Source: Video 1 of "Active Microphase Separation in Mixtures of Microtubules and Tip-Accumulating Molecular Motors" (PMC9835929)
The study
The authors mix purified, stabilized microtubules with kinesin-4, a motor that uses ATP to walk to microtubule plus ends and accumulates there. They film how the mixture organizes itself at different protein concentrations. There are no cells: the tubulin is from bovine brain and the motor is human Kif4A.

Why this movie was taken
It covers the low-microtubule condition, filmed in a thin sealed chamber with an ATP regeneration system. The matching figure used 200 nM kinesin-4 and 400 nM tubulin; the movie itself does not state these values. Microtubules (Alexa 647) are shown in black on a pale background; kinesin-4 (GFP) is blue. Fluorescence imaging, apparently spinning-disk confocal. The large square panel is the wide view; the narrow strips to the right and below are side views through the sample depth. The printed labels are xz, yz and xy; the axis naming may differ from the paper's. The printed clock runs from 0 to 87 min. No scale bar is shown.

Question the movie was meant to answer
How are microtubules and kinesin-4 arranged in space, and how does that arrangement change over time, if at all?

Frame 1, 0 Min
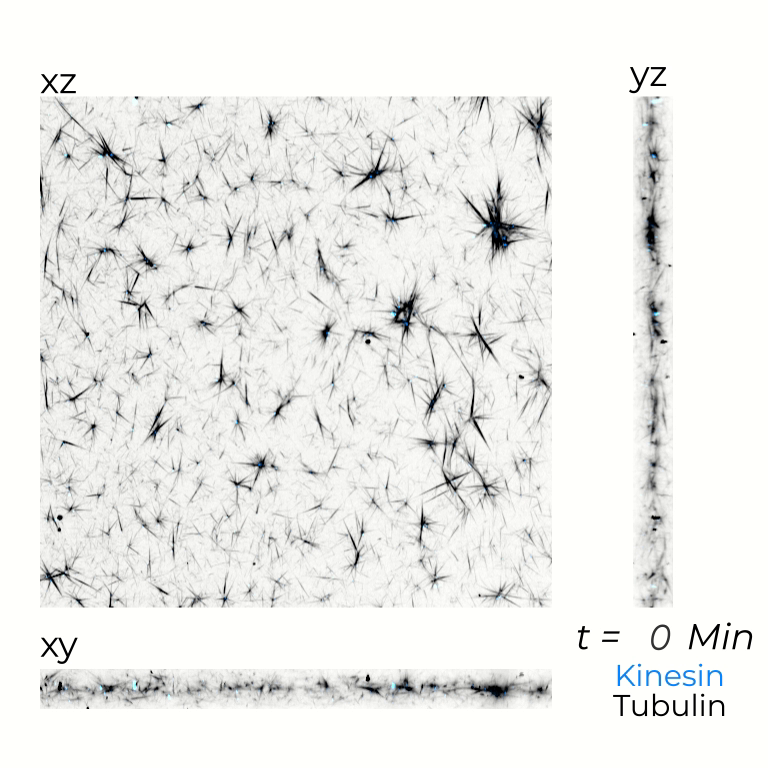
The system is a two-component active material: stabilized microtubules, which neither grow nor shrink appreciably, and kinesin-4, which spends ATP walking along them. Each filament is polar, so motors run to its plus end and crowd there as a cap. In single-filament work with kinesin-4 alone, such a motor-dense tip can slide along a second filament and stalls when it meets that filament's own motor-dense tip (PMC6200392), which would draw plus ends together. Repeated, this should yield asters, with plus ends and motors at the centre and minus ends pointing outward. The movie asks what such asters do next in a dilute mixture: settle, merge or link into something larger.

Sorting is already well advanced, so clock zero probably falls some time after mixing. Microtubules form many small, separate asters and tapered bundles, with kinesin-4 concentrated in compact spots at some of their hubs. That placement fits plus-end-in polarity, although filament polarity itself is not labelled. Fine, short filaments still fill the gaps, while a few large, multi-armed clusters and some chains of touching asters suggest that merging has begun. The side views show the densest clusters near mid-depth, with fainter filaments above and below, so the asters are suspended in the chamber rather than lying on one wall.

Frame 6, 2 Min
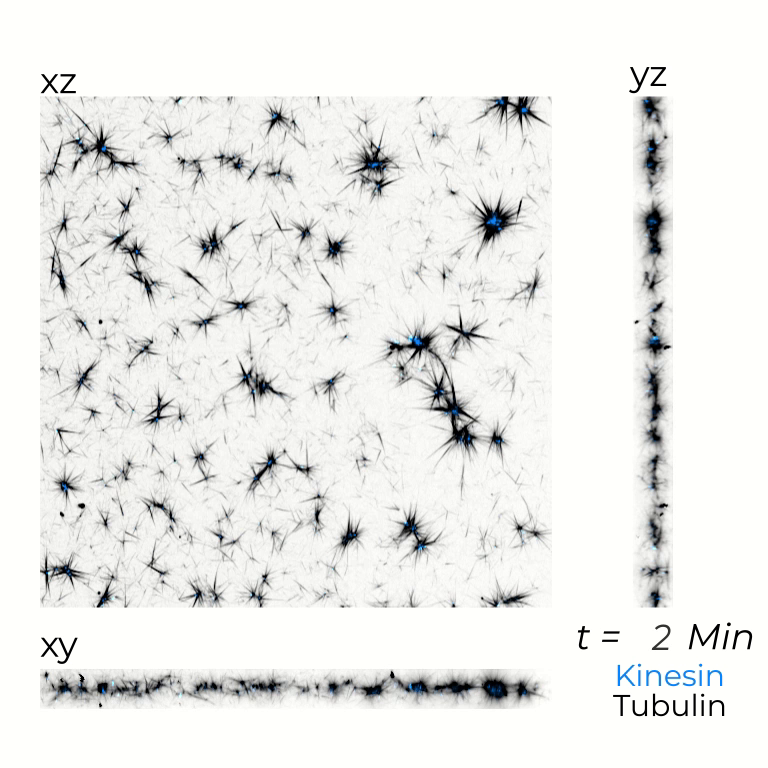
Asters are capturing filaments and merging, so the mixture coarsens within two minutes into fewer, larger, better-ordered asters. Loose filaments thin out between them and in the upper and lower parts of the side views, as if swept into the mid-depth clusters. Kinesin-4 spots grow and brighten at the hubs while microtubule arms splay outward, strengthening the case for plus-end-in sorting. Motors are probably still running inward and arriving with each captured filament.

The largest cluster, irregular with scattered motor spots at first, rounds into a radial aster around one kinesin-rich core, and its ring-like neighbour closes into a compact hub. Below that neighbour, loosely spaced asters draw together into a chain joined to it by a curved bundle. This shortening suggests that motors on one aster pull along a neighbour's arms. Hydrodynamic drift could help bring asters together, but the persistent bundle favours a mechanical link. Many smaller asters remain separate.

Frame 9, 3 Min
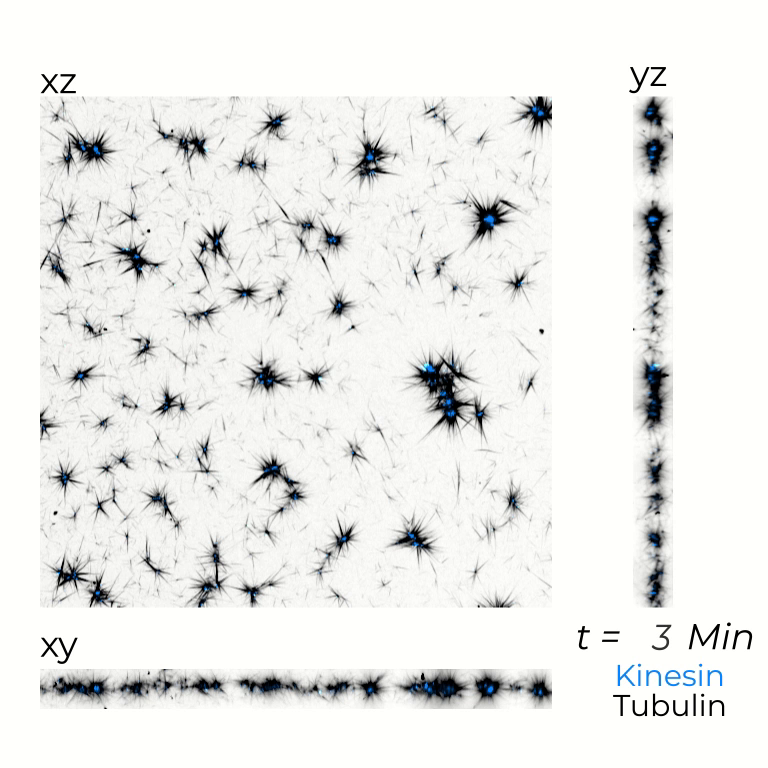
Asters that are linked by microtubules now contract into shared clusters, and pulling the hubs together outpaces fusing them. Within about a minute the curved bundle shortens, and the chain folds up against its upper neighbour, drawing in the aster beside it. The compact aggregate still holds several separate kinesin-4 cores, so its plus ends have been gathered but not yet re-sorted around one centre.

Probably, motor-dense plus ends catch a neighbour's outward arms and walk up them toward that neighbour's hub, so the hubs approach. Kinesin-4 alone does not bundle filaments along their length when ATP is present (PMC6200392), so tips are likelier than mid-filament motors to carry the pull. The large aster nearby stays almost in place while the linked asters converge, which further favours mechanical pulling over bulk flow.

Contraction is local: the row of asters near the top of the field splits into two separate groups as it shortens, suggesting that its links were too sparse or weak to hold it together. Elsewhere, a two-hubbed cluster tightens as a smaller neighbour draws nearer.

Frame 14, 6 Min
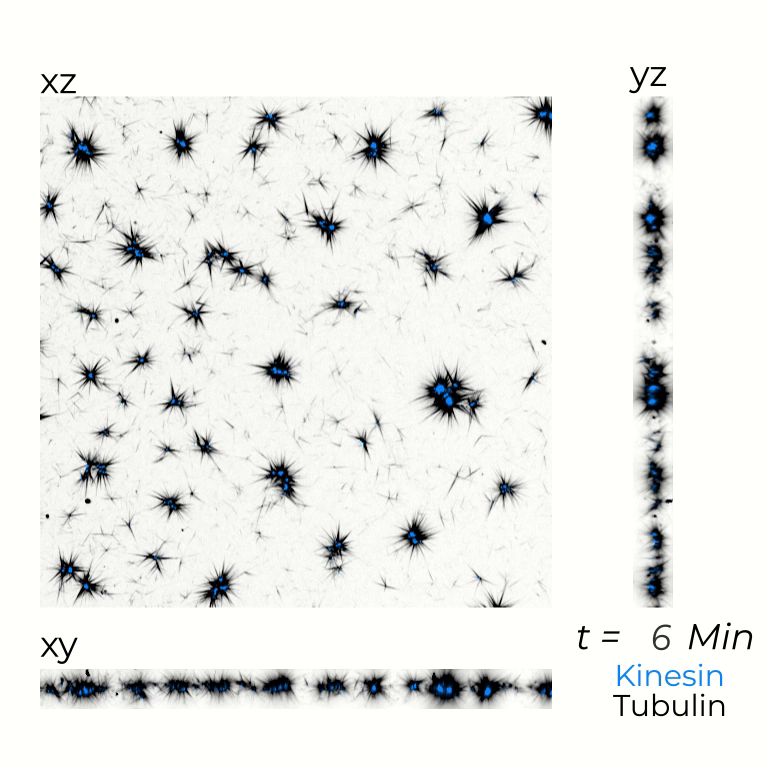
Core fusion is now catching up with gathering: asters already in contact contract into compact clusters, and some consolidate their plus ends around fewer centres. The folded chain tightens into a dense aggregate whose scattered kinesin-4 spots become a few large cores, while the two-hubbed cluster near the top rounds into a nearly radial aster. Probably, motors at each core keep walking along captured arms until the plus-end pools meet. Those pools then merge slowly, because crowded arms must slide and reorient.

At mid-field, a small aster is drawn steadily along its bridge into a larger neighbour, but the cluster still holds a row of separate cores. Capture continues elsewhere: initially separate asters join into a new slanting chain, so linking and compaction run side by side. Loose filaments thin further and gaps widen. The large isolated aster barely moves, again suggesting that convergence needs overlapping arms and will slow as neighbours fall out of reach.

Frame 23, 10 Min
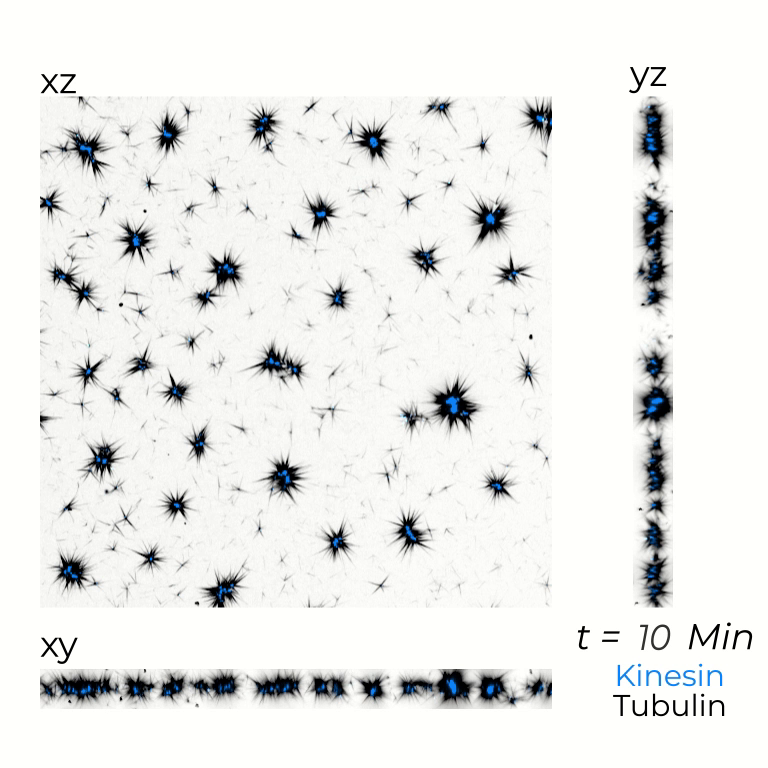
The network keeps coarsening by local contraction: linked asters collapse into compact ones, and the product can then capture the next neighbour. The slanting chain folds within about two minutes into one rounded aster with clustered kinesin-4 cores. A thin microtubule bridge then links it to the separate aster below, which barely approaches at first, then closes much of the gap by 10 min. Probably few arms overlap at first, and as more engage, more motors share the pulling.

Core fusion also advances. The paired asters near the lower left corner become one, and the largest aggregate gathers its scattered cores into a nearly continuous centre while a small aster now lies beside it. Fusion is not uniform: the mid-field cluster lengthens, its row of cores still unresolved, perhaps because it has captured another aster or turned in depth.

In the gaps, sparse filaments increasingly form tiny stars, suggesting that sorting continues locally even beyond the reach of large asters. The large isolated aster still hardly moves.

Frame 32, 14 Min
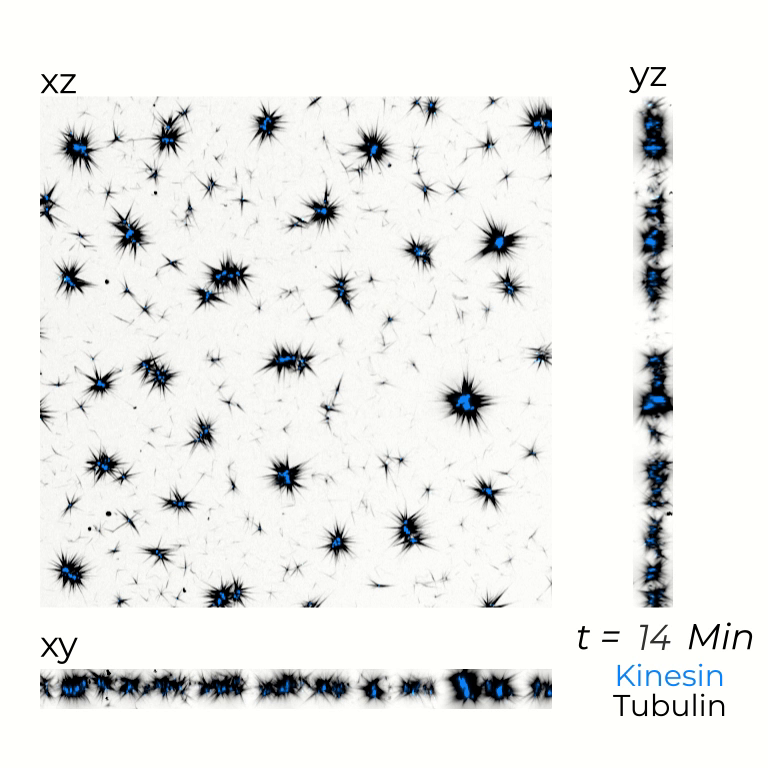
Capture and core fusion now run at very different speeds from one aster to the next. The largest aggregate takes in its small neighbour within about a minute, then re-sorts the captured plus ends, rounding into a radial aster with one dominant kinesin-4 centre by 12 to 14 min. The side view shows this core stretched through the depth, so it is not yet a point-like hub.

Elsewhere, two asters near the left edge merge early, while another pair closes its gap around 12 to 13 min but keeps separate cores. The aster formed from the slanting chain widens into a row of cores, and its small lower partner stays distinct; it may have turned in depth or taken in material from above or below. The mid-field cluster also keeps its row. Crowded, interlocked arms probably make re-sorting slower than capture.

The large aster above the main aggregate shifts toward a smaller one early on, then stops without merging, perhaps after a brief pull or local flow.

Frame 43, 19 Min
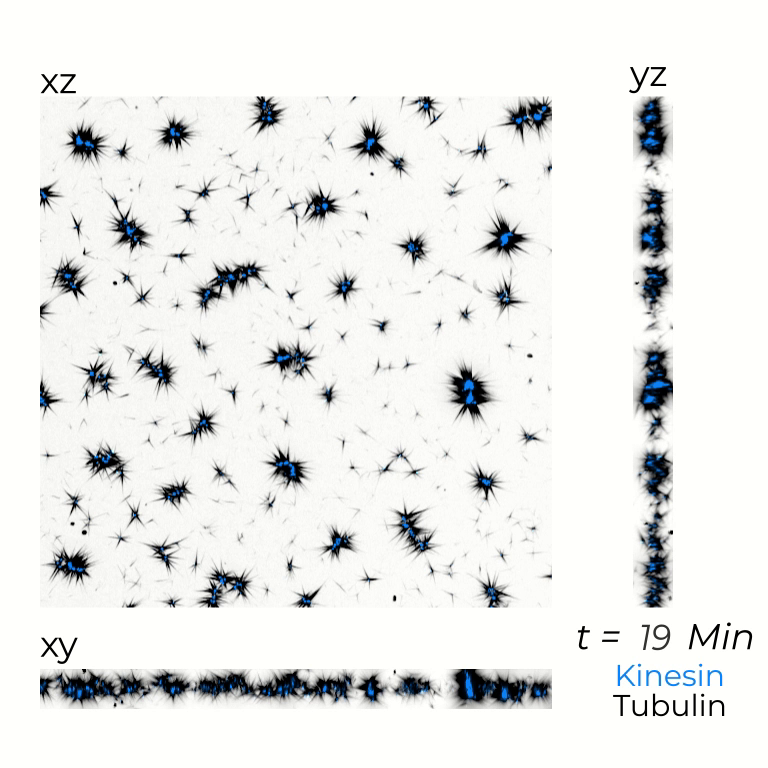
Asters keep capturing neighbours, but merging does not always end in a round aster: some draw out into rows of cores. The cluster from the slanting chain first lengthens, then touches its lower partner by about 17 min and keeps a line of separate kinesin-4 cores with arms splayed to either side. A cluster low on the right likewise draws out into a row, and one at the bottom edge opens into an arc. Probably, side-by-side plus-end pools hold together while crowded tips and arms prevent full fusion; new arrivals or turning in depth could also contribute.

Smaller assemblies still compact. The stretched aster above mid-field rounds up, and another opens into a V near 16 min before closing again. Loose stars above it gather into a small aster that ends beside a larger one.

The largest aster's single centre was not a final state: its core becomes two-lobed as the aster elongates. The side views show kinesin-4 spanning much of the depth there, suggesting an extended, perhaps sheet-like core. Elsewhere too, kinesin-4 cores now occupy a thicker zone around mid-depth, so the asters no longer share one thin layer.

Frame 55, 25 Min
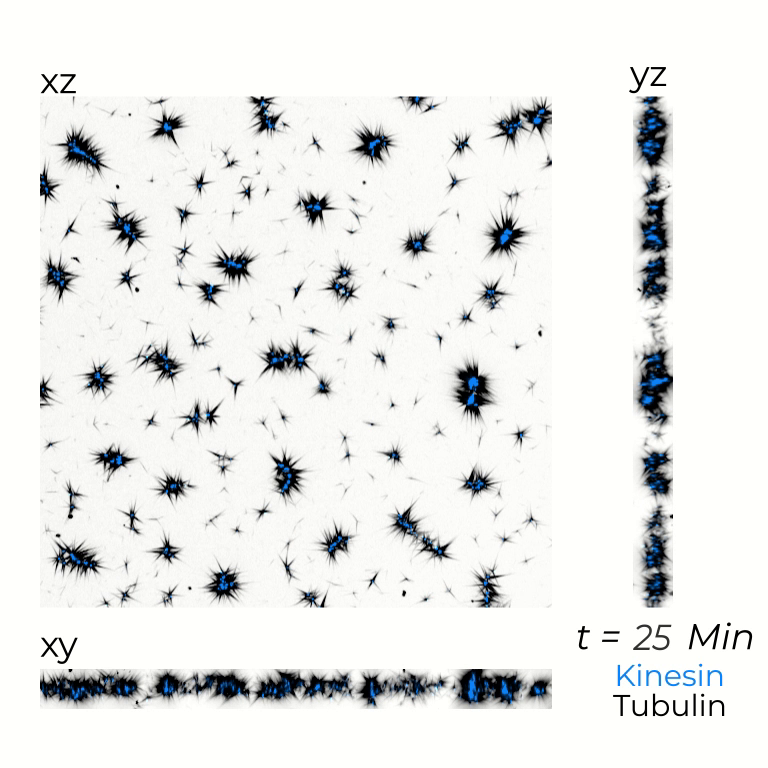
Compaction, linear growth and splitting now run side by side, so the arrangement is still being remodelled. The row from the slanting chain contracts by about 23 min into a compact aster with clustered kinesin-4, while its lower partner pulls apart from it. The bottom-edge arc also closes into a radial aster with clustered cores.

Capture can equally produce a line. The upper-left aster absorbs its small neighbour by about 22 min, then stretches into a wedge with a nearly continuous kinesin-4 strip and arms on both sides. Probably, plus ends align side by side as a layer where crowded arms cannot pack around a point.

The low right-hand row lengthens and thins, and two small asters open late: one into a ring of cores, the other into a pair. Outward pulling, arm crowding or turning in depth could each open them. The largest aster keeps its two-lobed core, so that division persists.

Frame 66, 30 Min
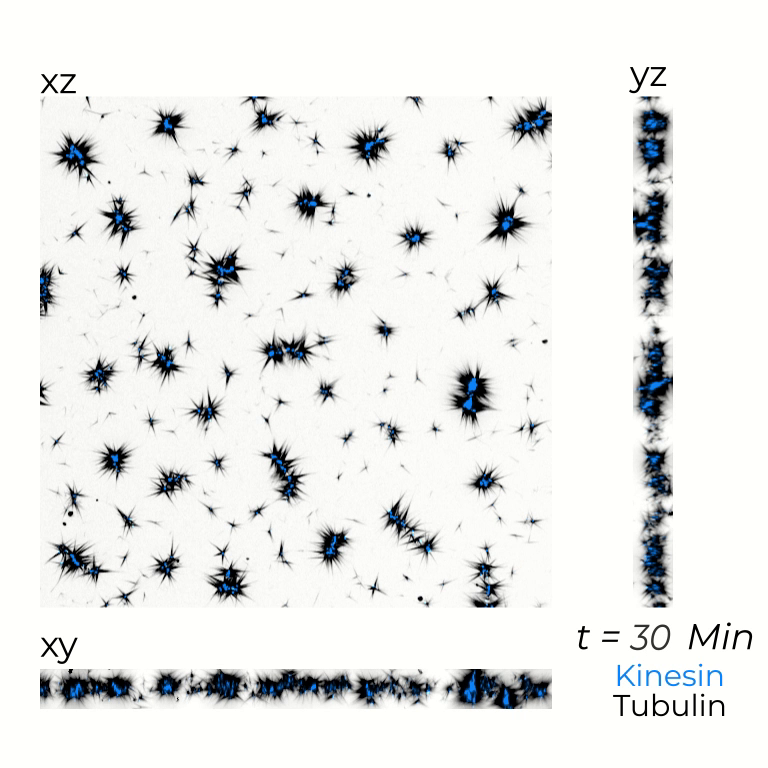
Linear and open arrangements are still reversible in many asters, because capture and plus-end sorting keep remodelling them. The upper-left wedge takes in a neighbour near 28 min, briefly loosens, then rounds up by 30 min, so its kinesin-4 strip was not a final layer. Both small asters that opened late also close again, the ring by about 28 min and the pair soon after. The upper-right pair merges too, and above mid-field a lower partner stretches out before being drawn in, probably by motor-dense tips pulling along a neighbour's arms.

Larger assemblies can do the reverse: the arc below mid-field straightens into a longer row, and the largest aster's two cores persist with a clearer waist. Probably, crowded arms resist packing around a point.

Late on, the large aster near the right edge shifts toward one chamber face in both side views. Settling, wall contact or an off-axis pull could explain this. The kinesin-4 cores together now reach through about half of the imaged depth, twice their share at 10 min, mostly because the largest asters have thickened or moved off mid-depth.

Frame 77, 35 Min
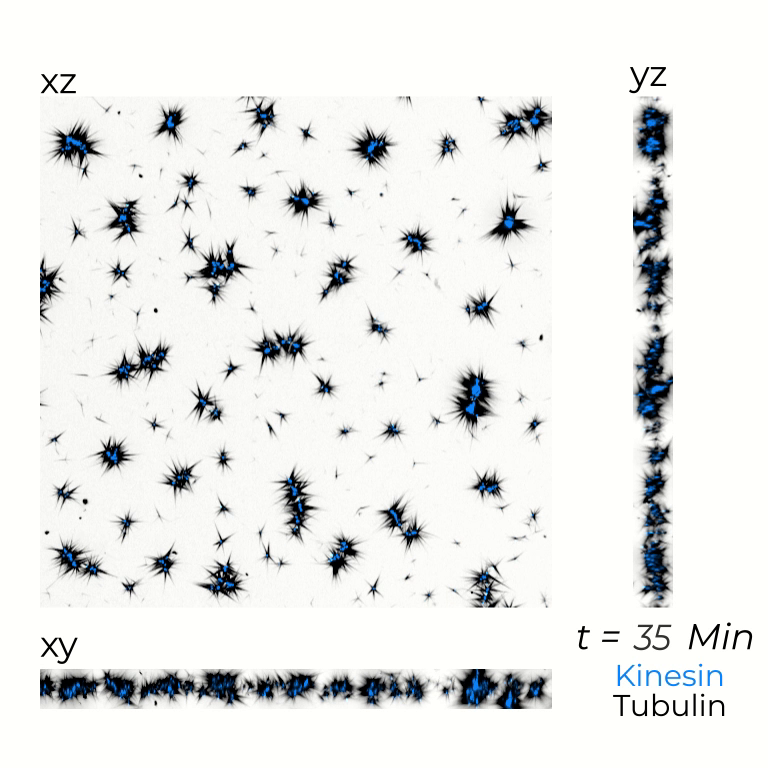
Capture is bridging larger gaps by way of small asters, and the products mostly line up instead of rounding. Left of mid-field, a small aster between two larger ones joins the left one by about 32 min; the gap then closes and all three form one row of kinesin-4 cores by 35 min. Probably, its arms overlap those on both sides, relaying motor pulling across a distance the large asters could not span alone.

The row below mid-field takes a small aster into its lower end near 32 min, then lengthens and straightens. End-on capture can therefore extend a line, probably because its crowded sides resist insertion.

Remodelling still runs both ways: the low right-hand row shortens as its upper cores align into a strip, while the compact aster to its left stretches apart. The upper-right pair again shows two distinct hubs, so its earlier merger was incomplete or reversible. The largest aster stays two-lobed.

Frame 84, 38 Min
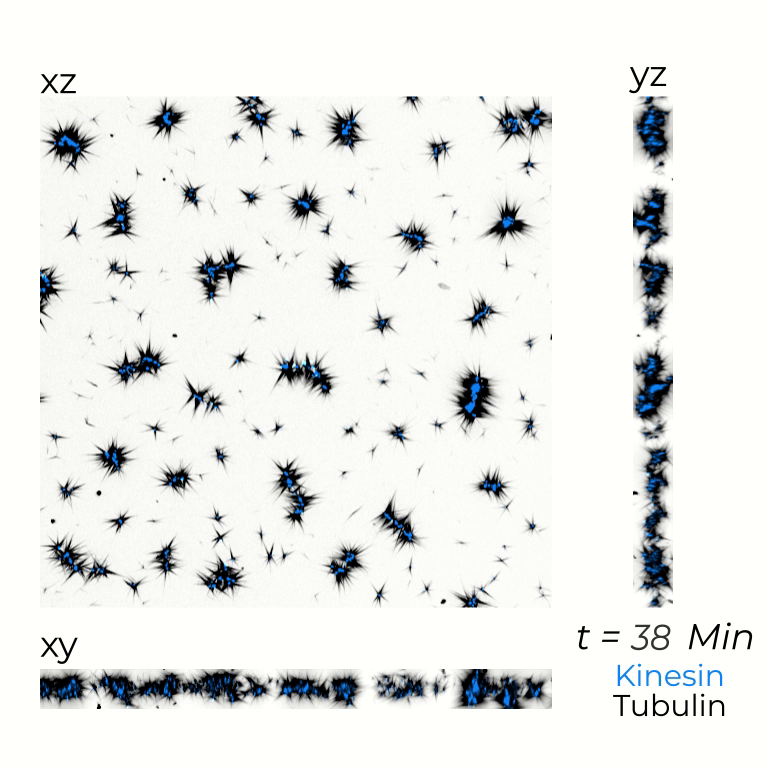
Capture at the ends of existing rows keeps building lines. Near mid-field, a small aster links to one end of a row by a thin microtubule bridge at about 37 min and joins it by 38 min. The row itself shifts and bends toward its new partner, so the pull is mutual, probably because motor-dense tips on each side work along the other's arms. Two such cases make row ends look like easy places to enter, but do not show that the sides are closed.

The cluster above and to the left takes in a small aster around 37 min, then draws its lower partner close. Low on the right, two linked hubs contract into one narrow strip of kinesin-4 cores, while the open aster above mid-field closes into a compact one.

Rows are not rigid: the one below mid-field kinks and narrows at a waist, and small pairs on the left stretch apart. The largest aster's two lobes now join through a narrow waist into one elongated core, so its division is closing without rounding.

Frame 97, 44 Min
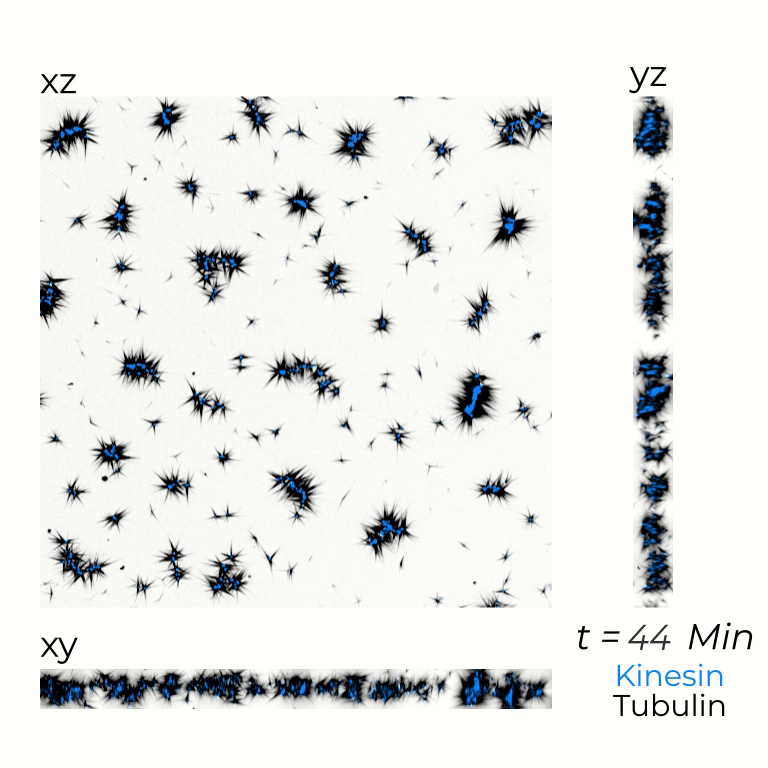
Motor pulling is now joining large neighbours, with slow linking followed by rapid closure. Low on the right, the narrow strip and the cluster beside it stay apart for several minutes; a thin microtubule bridge is visible by about 42 min, and the two then close and merge by 44 min. Probably, the pull grows as more motor-dense tips reach the neighbour's arms.

Just above and to the left, the kinked row first draws out into two hubs at its waist, then collapses by 44 min into a compact aster with an elongated kinesin-4 core. The waist was therefore a weak link, but not a break. The left-hand pair also compacts early.

Opposite changes continue: the mid-field row bends and loosens at its lower end, while the upper-left aster and a smaller one right of mid-field elongate. About half of the sizeable assemblies are now clearly longer than wide, up from about a third at 38 min.

The largest aster's lobes now form one continuous strip, and kinesin-4 still spans much of the depth there. This strengthens the case for a sheet-like layer of plus ends.

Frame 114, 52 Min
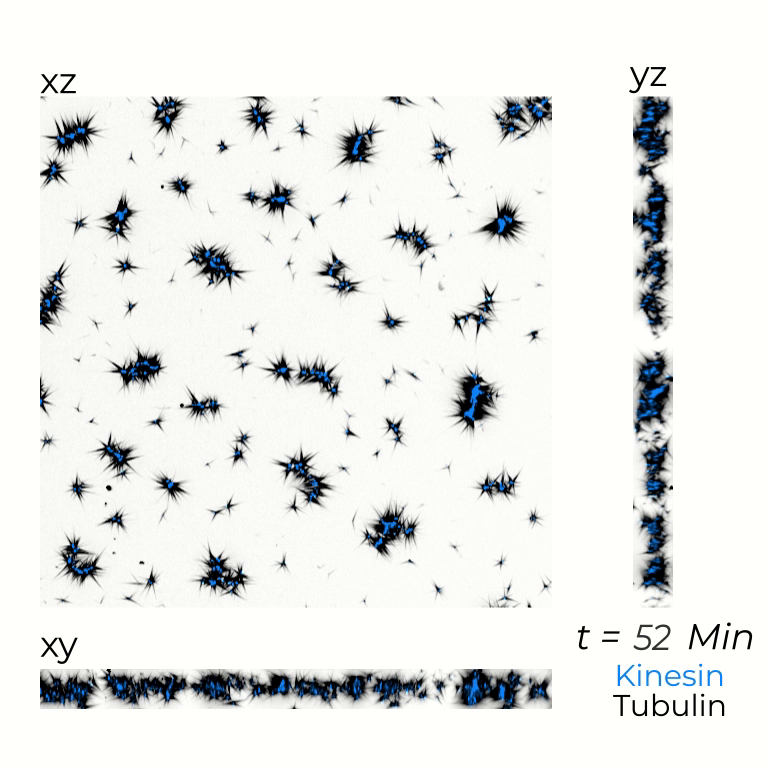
Small asters near the bottom edge show how the network pools distant material: a paired aster, a larger cluster and loose stars beside them link into an open web by about 50 min, which collapses into one multi-core cluster by 52 min. Probably, each added bridge brings more motor-dense tips onto neighbouring arms, so closure accelerates.

Compaction still does not guarantee a lasting aster. The kinked row that had collapsed by 44 min spreads again and shows two hubs, so that compact state was transient. The mid-field row thins and nearly separates at its left hub, and a small aster near the right edge stretches into a chain. Outward pulling, weak cohesion between plus-end pools or turning in depth could explain these openings.

Other assemblies tighten: the open cluster above mid-field closes early, then elongates, while the lower-left arc curls inward late. The largest aster keeps its continuous kinesin-4 strip. A small aster is drawn to its flank by about 47 min and works in among the side arms, so a crowded side can capture too, only slowly.

